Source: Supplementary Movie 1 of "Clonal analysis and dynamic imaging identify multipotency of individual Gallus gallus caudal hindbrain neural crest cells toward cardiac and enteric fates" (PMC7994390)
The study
The authors label neural crest cells of the chick embryo hindbrain with retroviruses or by photoconversion, trace their descendants, film their movement in cultured tissue slices, and test candidate signalling pathways.

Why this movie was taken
It is part of the description of cell behaviour at the cardiac level (mid-otic to somite 3), in unperturbed tissue. Replication-incompetent avian retrovirus encoding membrane-YFP (green) was injected into the neural tube at stage HH9, so only infected cells and their progeny are seen. About 22 h later (HH13) the embryo was sliced, cultured and imaged in transverse view. Single panel, green channel only; tissue outlines are not shown and no structures or axes are labelled. Some round bodies are also green; the paper does not explain them for this movie. The printed clock runs from 0 to 642 min; the frame interval is not stated. Scale bar 30 µm.

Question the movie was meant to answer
How do labelled cardiac-level neural crest cells move, individually and as a population, and what do sister cells do after division?

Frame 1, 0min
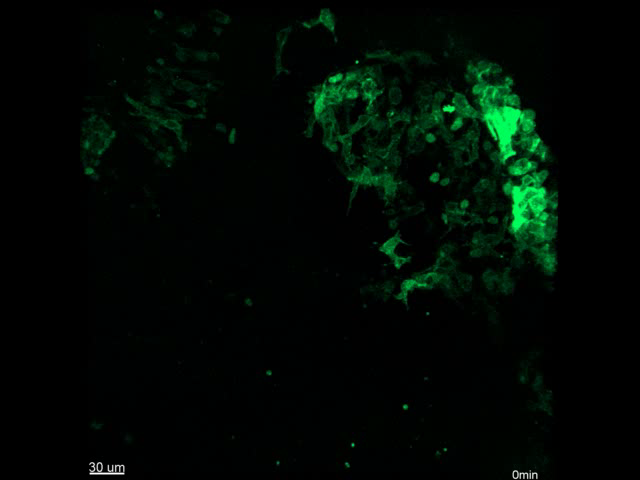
Cardiac neural crest cells arise in the dorsal hindbrain, leave the neuroepithelium by epithelial-to-mesenchymal transition and migrate laterally and ventrally. From other work, many go on toward the caudal pharyngeal arches and the heart outflow tract (PMC6721792). They pull themselves along with actin-driven protrusions while repeatedly touching their neighbours. Because membrane-YFP is inherited from infected precursors, the movie can test whether these cells advance singly or as a stream, and whether sisters stay together after division. Uninfected crest, ectoderm, mesoderm and matrix are also present but dark.

At HH13 the population is already mesenchymal and dispersed. Many labelled cells form a loose network, touching through thin processes around dark spaces that may hold unlabelled cells. At its ventral margin (assuming dorsal is up), a few cells extend spikes or several arms into unlabelled territory, as migrating crest would, though one frame cannot show direction. The faint, elongated, roughly parallel cells on the far side are possibly neuroepithelium. The dense, bright band at the opposite edge is packed like an epithelium. In comparable hindbrain injections, labelled cells outside the neural tube were all crest (PMC6721792), so it is more likely crest crowded beneath the surface ectoderm than ectoderm itself. Round bodies could be nuclei, rounded cells or debris; one bright, lumpy bar resembles a metaphase plate, which only later frames can test.

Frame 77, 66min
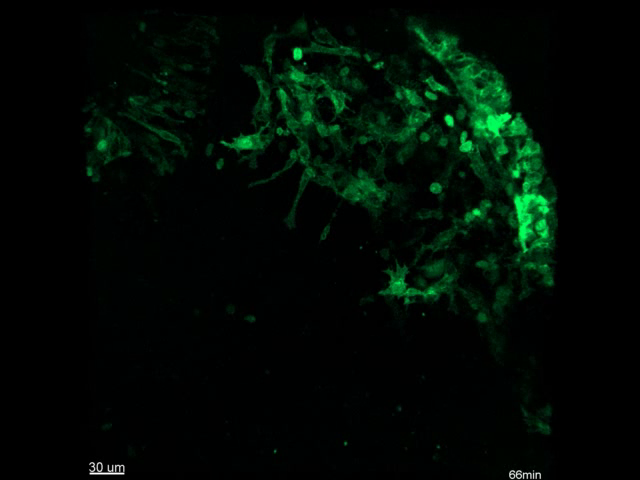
The crest population advances as a connected, loosening network. At the edge facing the presumed neuroepithelium, a bright cell keeps a spiky front and travels about 60–70 µm, near 1 µm/min, moving fastest after about 42 min. The elongated cells opposite barely shift, so this is migration rather than slice drift. Neighbours send long processes into open territory, and one ventral spike is reduced to a swollen tip on a beaded thread, more like a process retracting or breaking than a new cell. Actin protrusion and adhesion turnover probably drive this.

Contacts also form: the isolated multi-armed cell moves ventrally, touches the lower cluster by about 12 min and then stays there, still extending spikes.

Cells divide while migrating. The lumpy bar has become two parallel bars by 6 min, which are farther apart at 12 min. This supports metaphase to anaphase and suggests that some round bodies are chromatin or nuclei. In the ventral group, a cell rounds by 24 min and keeps its full size when a second, equally large round cell appears against it at 36 min. They are therefore probably neighbours rounding in turn, perhaps for mitosis, rather than sisters. Both lose the round shape by 60 min and apparently respread within the group.

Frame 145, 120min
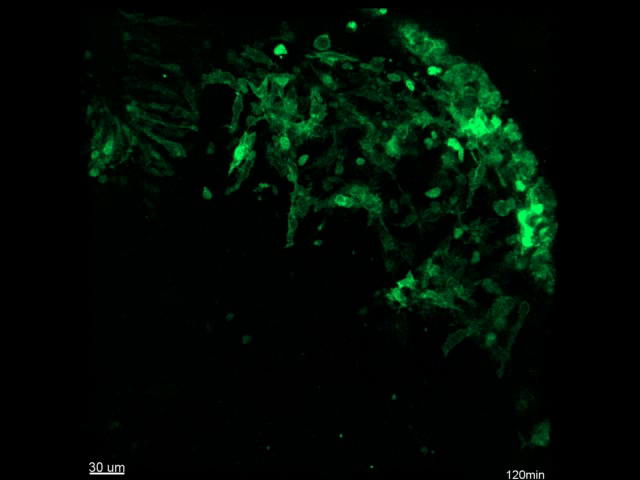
The crest cells keep dividing without leaving the network. The multi-armed cell that joined the ventral cluster still has its spikes at 84 min, rounds up by 90 min with a few thin fibres left, becomes two touching bodies by 108 min and is spiky again by 120 min. The sisters respread within about 12 min and still lie together. Rounding probably reflects adhesion loss and rising cortical tension, with retained fibres guiding respreading. In the medial group another cell, ring-shaped at 90–96 min, becomes two small touching bodies by 102 min and then merges back into the spread network.

Migration is turning ventral. The bright leader facing the neuroepithelium stops advancing, shortens by 84 min, then stretches ventrally beside a neighbour, as if repolarised by contact or a barrier, though neither is visible. A more dorsal cell extends toward the neuroepithelium, while the middle cluster sends a process toward the ventral one, and slender cells now reach beyond the ventrolateral edge.

Not every extension holds: two shrink to small remnants, and the swollen tip of the beaded thread has broken off by 114 min.

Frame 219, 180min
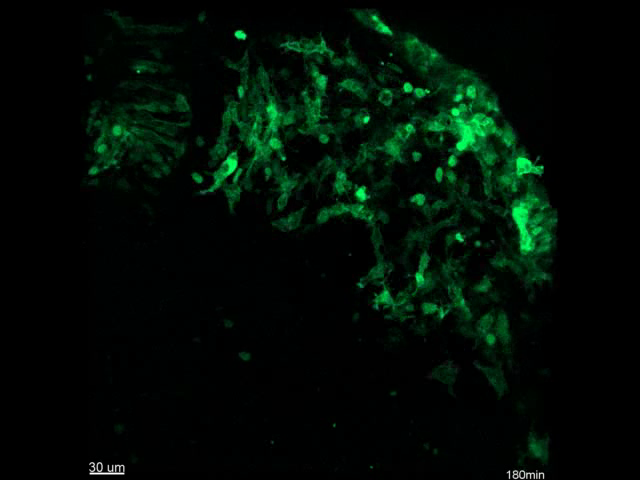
The crest is now spreading ventrally, mostly as a connected population, with one cell breaking loose. Cells facing the presumed neuroepithelium elongate dorsoventrally and leave a gap beside it, consistent with guidance by contact, matrix or a repellent cue. The former bright leader creeps only about 10–15 µm, though it extends a long ventral process.

The sisters in the ventral cluster now part. They stretch in opposite directions by 126–132 min, stay linked by a thin process until about 156 min, and lie roughly 30 µm apart by 174–180 min, each with its own spikes. At the ventrolateral edge, two slender cells advance roughly 25–30 µm and broaden; one separates and becomes multi-armed, so contact is not needed continuously for movement. Elsewhere, a strand from the middle cluster reaches the ventral one and persists.

Other cells divide. A spindle-shaped dorsal cell rounds by 132 min and becomes two small touching rings by 144 min, beside a rounded cell that is already respreading; by 156 min all share one spiky cluster. A spindle-shaped cell near the lateral band rounds by 144 min, lengthens into a barrel with bright ends by 156 min and then respreads, so it probably also divided.

By 156–168 min, a cell in that band fans a spiky protrusion outward, as motile crest would.

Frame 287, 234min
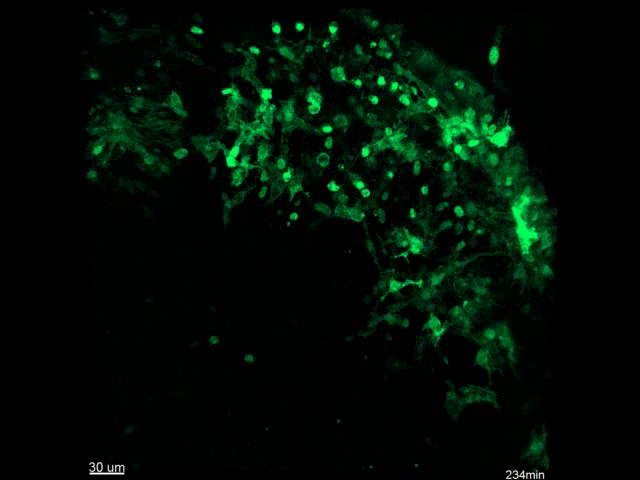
The crest keeps remodelling its contacts while its cells divide. The former bright leader withdraws its ventral process by 186 min, is round at 192 min and becomes two touching bodies by 204 min. By 216 min the bodies have given way to an elongated, spreading shape, so the sisters probably respread together, though their boundary is lost. In the ventral group a round cell holds a central bar from 186 to 198 min, turning as a rotating metaphase plate would, and cleaves into two joined halves by 210 min. Elsewhere a bar splits into two between 210 and 216 min, and the halves move about 15 µm apart by 222 min, consistent with chromatids separating. Round bodies also multiply, especially dorsally. Some are probably nuclei or rounded cells, but a focus shift could add to them, and a few fragmented ones suggest death.

The isolated ventrolateral cell moves about 25 µm ventrally and regains its neighbour by 222 min, so its separation was temporary. A long strand links the ventral group to the lateral band. A dim cell with a bright oval centre, probably its nucleus, leaves that band behind a faint spiky front, so it migrates rather than being extruded. A spiky cell also enters the gap beside the presumed neuroepithelium, weakening the idea of a strict barrier there.

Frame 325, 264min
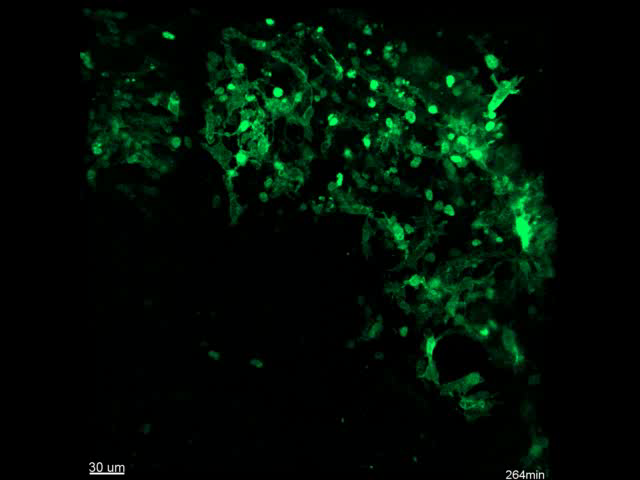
A cell in the lateral band now leaves by active migration. It stretches a long, branched protrusion outward by 246 min, gathers its body into that protrusion by 252 min, and by 264 min lies about 35 µm away, its spiky front still extended and a thin tail pointing back. This is front-led, probably actin-driven movement, not passive extrusion. The cell with the oval centre that left earlier hardly advances, although faint processes still reach from it.

Ventrally, a follower cell travels about 25 µm to meet the leading cell. Neighbours lengthen and join into an arc around a smooth, dark space roughly 50 µm wide, possibly an unlabelled vessel that they skirt.

A cell in the medial mesenchyme, ring-shaped at 234–240 min, becomes two small bodies in contact by 252 min, a probable division. A spiky cell in the central network, probably one of the ventral sisters formed near 108 min, instead draws in its arms and turns compact and lumpy around a hollow, without ever becoming smoothly round or giving two resolvable daughters. Mitosis is therefore unsupported there, and blebbing is possible. Dorsally, a cluster of small fragments persists from 240 min, strengthening the case for some cell death.

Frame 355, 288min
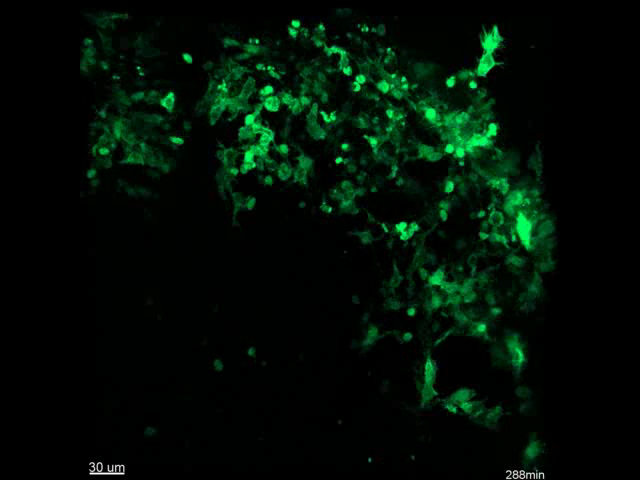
The crest keeps moving ventrally while contacts open and re-form. Beside the smooth dark space, the medial cell slides about 15–20 µm ventrally, and its link to the dorsal cells thins to a thread or breaks; the leading cells beyond it advance only about 10 µm. They still skirt the space, which fits an obstacle such as a vessel.

The cell that left the lateral band splits its front into two long arms by 270 min, meets the oval cell by 276 min and compacts against it, keeping fine fibres. By 288 min it has a spiky front pointing outward over its neighbour. Only these two bodies are ever seen, one bright and one dimmer, so this is contact between two cells rather than a division.

In the middle cluster, a spiky cell rounds by 270 min, becomes lobed by 276 min and stays so through 288 min. Earlier divisions respread within about 12 min, so this may be a slower division, overlapping cells or blebbing. Several cells facing the presumed neuroepithelium also round up, possibly for mitosis.

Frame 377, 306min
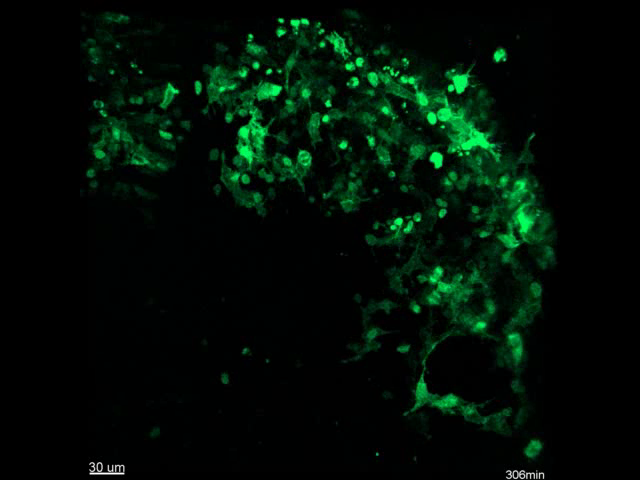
The crest cells keep making and breaking contacts. Outside the lateral band, the motile cell stretches to a full spindle alongside the oval cell by 294 min and separates from it by 300 min. It then crawls about 25–30 µm back toward the band with spikes trailing behind it. This reversal after contact is possibly contact inhibition of locomotion. The oval cell stays behind, and its bright content breaks into lobes by 306 min, as in a dying cell or a failed mitosis.

In the middle cluster, the persistently lobed cell breaks into several separate round bodies by 300 min. This makes apoptosis more likely than the slow division suggested earlier.

Ventrally, the medial cell advances about 10–15 µm, rejoins the leading cells, and keeps a long, thin process back to the dorsal group. The chain thus skirts the dark space, now over 60 µm wide. Beside it, cells extend new arms medially into unlabelled territory.

A bright cell also drops from the band and becomes lobed, perhaps dividing.

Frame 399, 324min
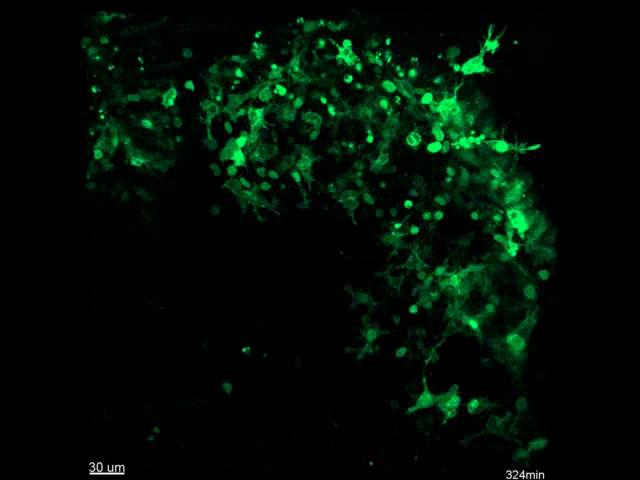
Crest cells keep migrating by extending and withdrawing protrusions, and lost contacts can be regained. Outside the lateral band, the cell that had crawled back reverses again: it points spikes outward by 312 min, fans long filopodia in several directions by 318 min, and by 324 min lies about 20 µm farther out, with a thread still tethering it to the band. Its front now reaches over the body it had left, which has broken into several bright lobes. Contact inhibition alone explains this return poorly; the crest cell may be probing, or perhaps engulfing, a dying neighbour.

A second bright cell in the band elongates outward and sends out a forked front by 324 min. The beads behind it may be a fragmenting trailing process or a dying neighbour.

Ventrally, the chain loosens. A middle cell rounds by 318 min, possibly for mitosis, opening gaps beside it, while the dorsal process persists as a thin thread. The middle cluster's fragments scatter and shrink, supporting apoptosis. The lobed cell below the band becomes oval without resolving into sisters, so division there is unsupported.

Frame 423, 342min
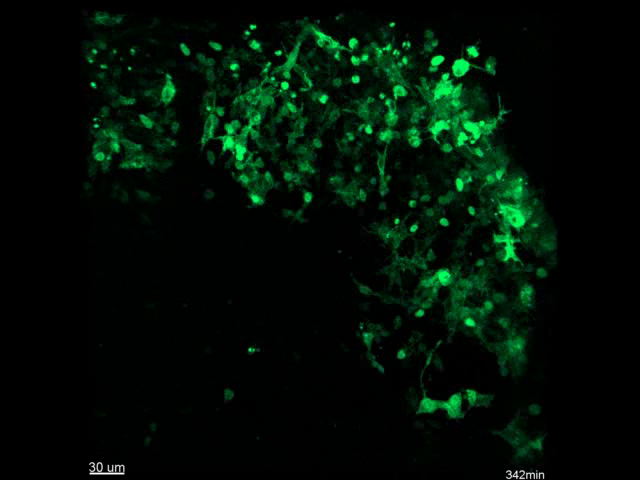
Crest cells keep dividing within the network, and one mitosis is now unusually clear. In the dorsolateral mesenchyme a round cell holds a central bar, probably a metaphase plate, through 336 min. The bar turns from oblique to level, as a rotating spindle would make it. By 342 min two small bodies lie in contact, aligned across the former plate, so these are probably fresh sisters. A ventral cell also rounds at 330–336 min and gives way to spiky cells by 342 min, though its sisters are not resolved.

Exploration outward is reversible. The forked-front cell fans its spikes at 330 min, then pulls back about 25 µm into the band, leaving a thin branched process. Beyond it, the motile cell that had reached over the lobed body draws in its tether by 336 min and rounds by 342 min with a single long process left. The body it touched stays close beside it, compact and unspread.

Ventrally, the chain closes its gaps by 330 min and stays joined. In the ventral part of the band a cross-shaped, probably exploring, cell holds short arms out, and medial cells stretch long processes ventrally.

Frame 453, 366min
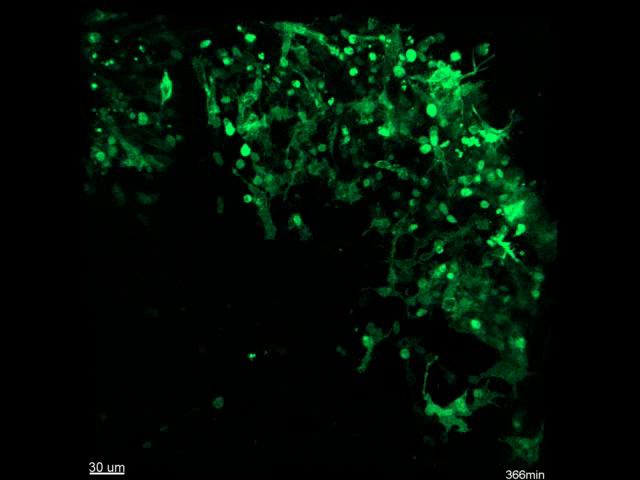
Crest cells here explore in cycles, withdrawing and then advancing again. The lateral-band cell that had pulled back refills its remaining thin branched process, fanning it out by 348 min, drawing its body in by 354 min, and by 366 min sits about 20 µm farther out with a spiky crescent front. The retained process probably keeps adhesions that guide re-advance. Just dorsal, the bright rounded body respreads into long branched arms between 354 and 366 min, so its rounding was reversible and not death.

The medial group's ventral edge also advances roughly 25–30 µm, as broad processes enter unlabelled territory. Around the smooth dark space, the chain's long dorsal thread now ends freely and shortens, so that link is probably lost, while lateral cells spread toward the chain.

Division continues: a ventrolateral round cell shows a central bar at 348 min, probably a metaphase plate, and looks split by 354 min. Two bodies lie there at 366 min, although one may be an earlier neighbour.

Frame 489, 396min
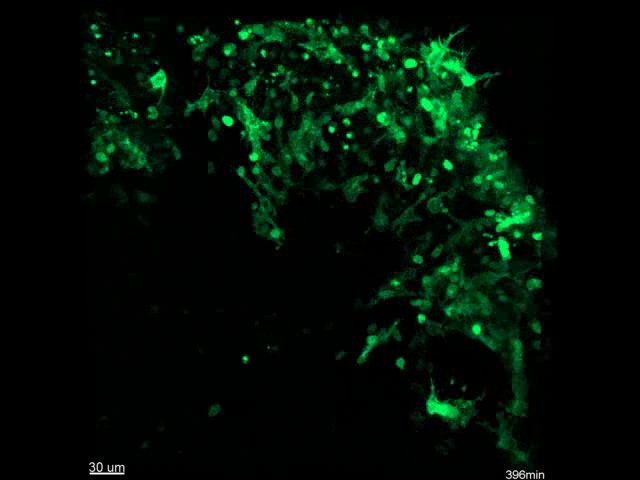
The crest cells are trading outward exploration for movement along their neighbours. At the lateral band, the cell with the spiky crescent front joins the long-armed dorsal cell through a stretched strand by 372 min. By 378 min the bright body appears to have shifted dorsally toward that partner, leaving faint outward arms that are lost by 390 min. The pair still sends out spikes at 396 min. Contact may have repolarised the cell, with contractility and adhesion release pulling in its rear, although its boundary with the partner is unclear. The beads left behind gather into a round cluster that does not respread, favouring a dying neighbour over a trailing process.

Beside the presumed neuroepithelium, two slender ventral processes advance about 25 µm, converge by 384 min, then shorten by roughly 15 µm, while a dorsal cell reaches medially into the gap.

Around the dark space, the chain withdraws its free thread and compacts. Lateral cells, by contrast, lengthen ventrally along the space toward the ventrolateral cell, so the population keeps skirting it.

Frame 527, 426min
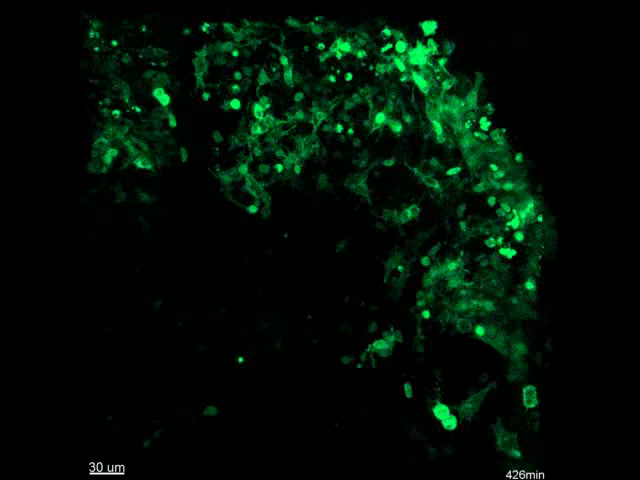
Rounding interrupts movement at several points in the crest network, and at least one cell divides. At the ventral front, the bright leading cell loses its long spike and rounds by 402–408 min, leaving small membrane beads along the spike's former path. Its middle neighbour in the chain, still spiky and separate at 408–414 min, rounds as well, so two round bodies touch there at 420–426 min. They are therefore probably neighbours rounding one after the other rather than fresh sisters; the third chain cell stays spread along the dark space. A cell beside the presumed neuroepithelium withdraws its tail, rounds by 408 min and becomes a touching pair by 426 min, which does look like division. A lateral cell of the ventral stream rounds by 420 min and lengthens into a barrel by 426 min, possibly in mitosis.

A crest cell reaches across the medial gap toward that medial rounding cell by 408 min, then pulls back, so contact is brief. The slender ventral processes retract roughly 20–25 µm dorsally, making their earlier advance exploratory.

At the lateral band, the spiky pair lengthens its outward arms until 408 min, then gathers them into compact bodies, again showing reversible exploration.

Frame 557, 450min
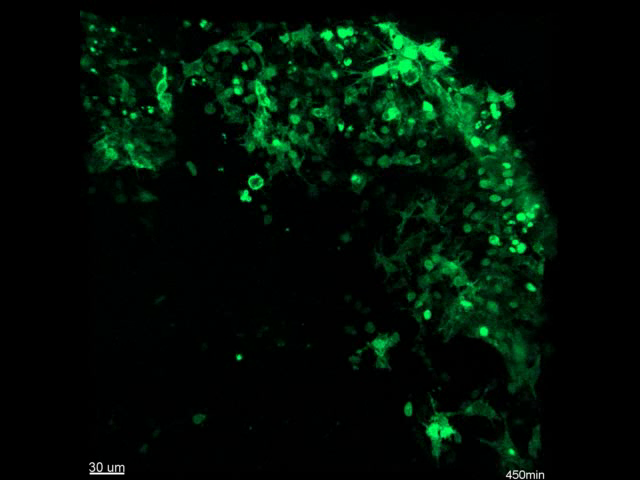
Crest cells that had rounded now respread and remain in contact. At the ventral front, the two round bodies change into a cluster of at least three spiky lobes by 438 min and reach the neighbour beside the dark space through a strand by 444–450 min. One or both rounded neighbours may therefore have divided, although the daughters' boundaries cannot be drawn; either way the cells rebuild adhesions and rejoin the stream within roughly 12–20 min. The sisters beside the presumed neuroepithelium lengthen into an end-to-end dorsoventral chain. The lateral cell of the stream also loses its round shape by 432 min, but no sisters are resolved.

The bright dorsal part of the lateral band becomes strongly protrusive: thin fibres fan ventrally by 438 min, then an elongated cell points long spikes medially by 450 min. A rounded outer body gives way to spread cells there, so rounding again looks reversible.

At the medial group's ventral edge, the slender processes persist until 438 min, then collapse by 444 min, leaving a round, membrane-outlined cell beside a lobed body. The round cell may be entering mitosis; the lobed one could be a retraction fragment or a dying cell.

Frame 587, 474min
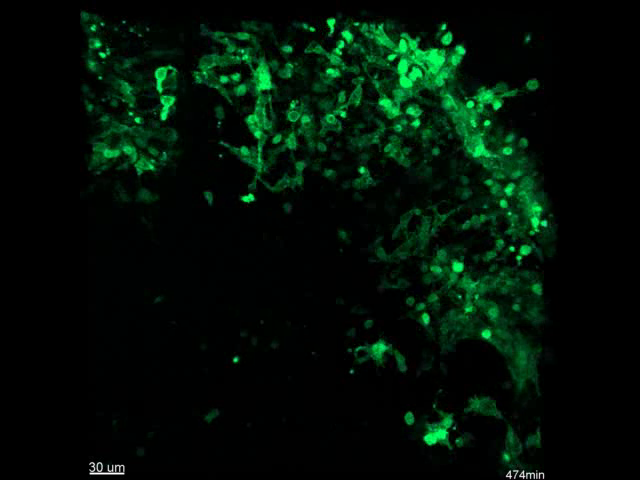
The crest cells extend and then withdraw, so the network rewires with little net advance, but one division is clear. At the medial group's ventral edge, the round cell becomes two small touching rings at 456 min. By 462 min they have given way to spread, spiky cells still in contact with each other, so fresh sisters can rejoin the network within about 6 min. By 474 min a thin dorsoventral process joins a sideways branch at that spot. The neighbouring lobed body stays compact, favouring a fragment or dying cell.

Outside the lateral band, a rounded body moves about 20–25 µm outward at the tip of a tapering stalk, which thins to a thread by 474 min. This could be a cell squeezing forward with a trailing process. The bright dorsal cells drop their long medial spikes only after 462 min, then compact.

Deeper in the mesenchyme, thin cells link around a dark space. The presumed sisters beside the neuroepithelium shorten into two bodies, still neighbours but barely touching, and the ventral cluster loses its strand to its neighbour by 474 min.

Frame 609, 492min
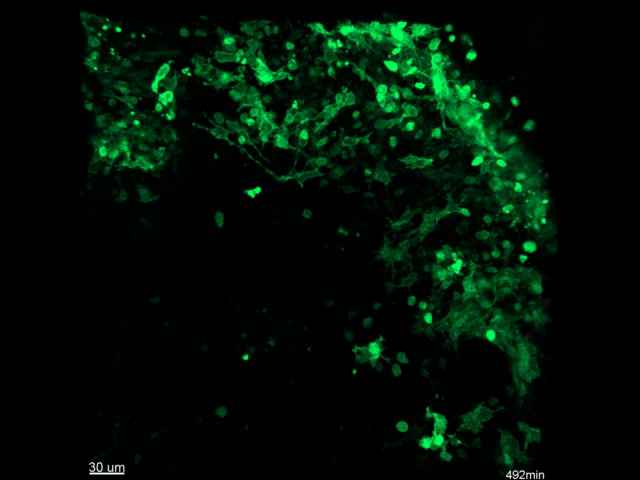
The crest network reorganises by swinging and reconnecting its processes more than by advancing. In the medial group, the dorsoventral process gives way to an oblique chain by 486 min: a multi-armed cell reaches medially into the gap and joins, through a thin strand, a spread cell at the ventral edge. Deeper in the mesenchyme, the cells around the dark space straighten into parallel strands angled toward the lateral band, suggesting shared tension or matrix guidance.

At the lateral band, bright dorsal cells send fibres ventrally by 486 min, then stretch along the band by 492 min. The outward pair lengthens through 480–486 min but mostly disappears by 492 min, by retraction or by leaving the focal plane.

Beside the presumed neuroepithelium, the upper presumed sister becomes slender and regains closer contact with the lower one. In the ventral cluster, an arm-bearing cell stretches dorsally while two bright bodies beside it stay compact, so its members no longer behave alike. The medial lobed body tumbles without spreading, and bright round bodies in the lower lateral mesenchyme break into a ring of beads from 480 min; both probably reflect cell death.

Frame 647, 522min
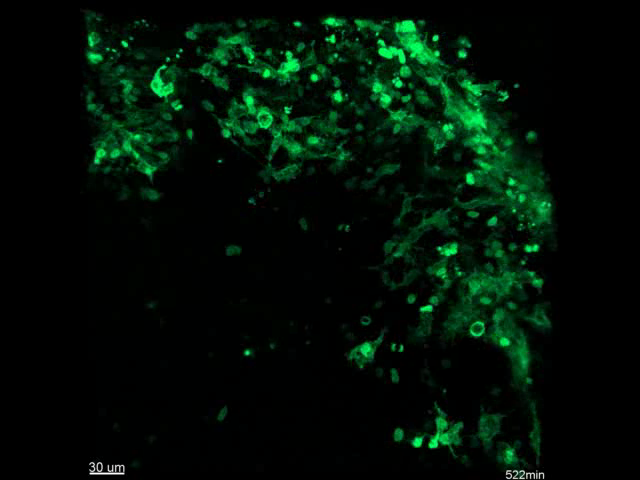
Several crest cells enter mitosis together, at different stages. Next to the spiky medial cell, a small oval body narrows to a bar by 516 min and splits into two parallel bars by 522 min. This is a clear match for metaphase to anaphase, so some round bodies are probably labelled nuclei. One cell above the dark space and another in the middle cluster round into smooth, membrane-outlined rings by 516–522 min, probably through mitotic rounding, although neither has divided.

Migration continues in more than one direction. Below the lateral band, a spiky mesenchymal cell moves about 25–30 µm dorsolaterally, probably turning back toward its neighbours. Ventrolaterally, a spread cell narrows into a strand that joins the stream beside the dark space. Deeper strands extend long processes to the band.

The medial lobed body separates by 504–510 min and is reduced to tiny beads by 522 min, favouring apoptosis. Near the neuroepithelium, the presumed sisters draw into one compact, hooked mass and can no longer be told apart.

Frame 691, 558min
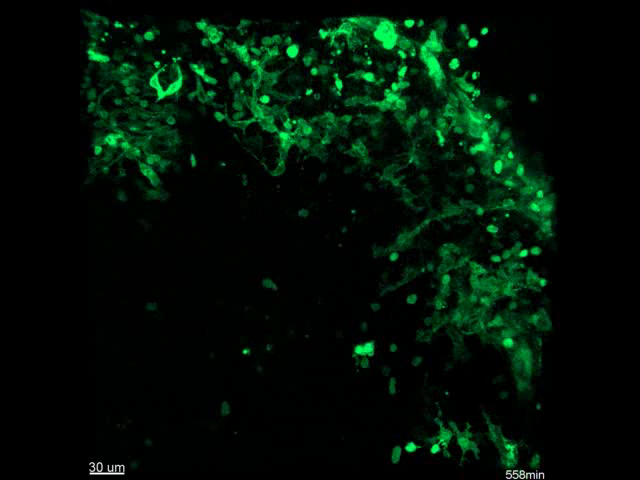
Several crest cells complete division in this interval, and most respread at once. The ring-shaped cell above the dark space becomes two small touching rings by 528 min and is spread again by 534 min. The middle-cluster ring elongates into two joined lobes by 546 min, and a third cell in the ventral mesenchyme, ring-shaped at 540–546 min, gives two touching rings by 552 min. The spiky medial cell stays armed at 534 min, withdraws most spikes by 546 min and forms two bright touching lobes by 558 min, probably cytokinesis with the daughters still joined. Rounding thus briefly removes single cells from migration while their neighbours keep moving.

Between the central and lateral groups, elongated cells line up end to end by 540–546 min, bridging the gap, then loosen by 558 min. Deeper cells straighten into a strand over 100 µm long toward the lateral band, consistent with shared tension or matrix guidance. The ventral group instead loses its lateral strand by about 546 min, while its cells extend separate spiky arms.

Near the neuroepithelium, the compact mass opens into two arms joined ventrally, cupping a dimmer labelled neighbour: sisters still in contact, or one cell wrapping that neighbour.

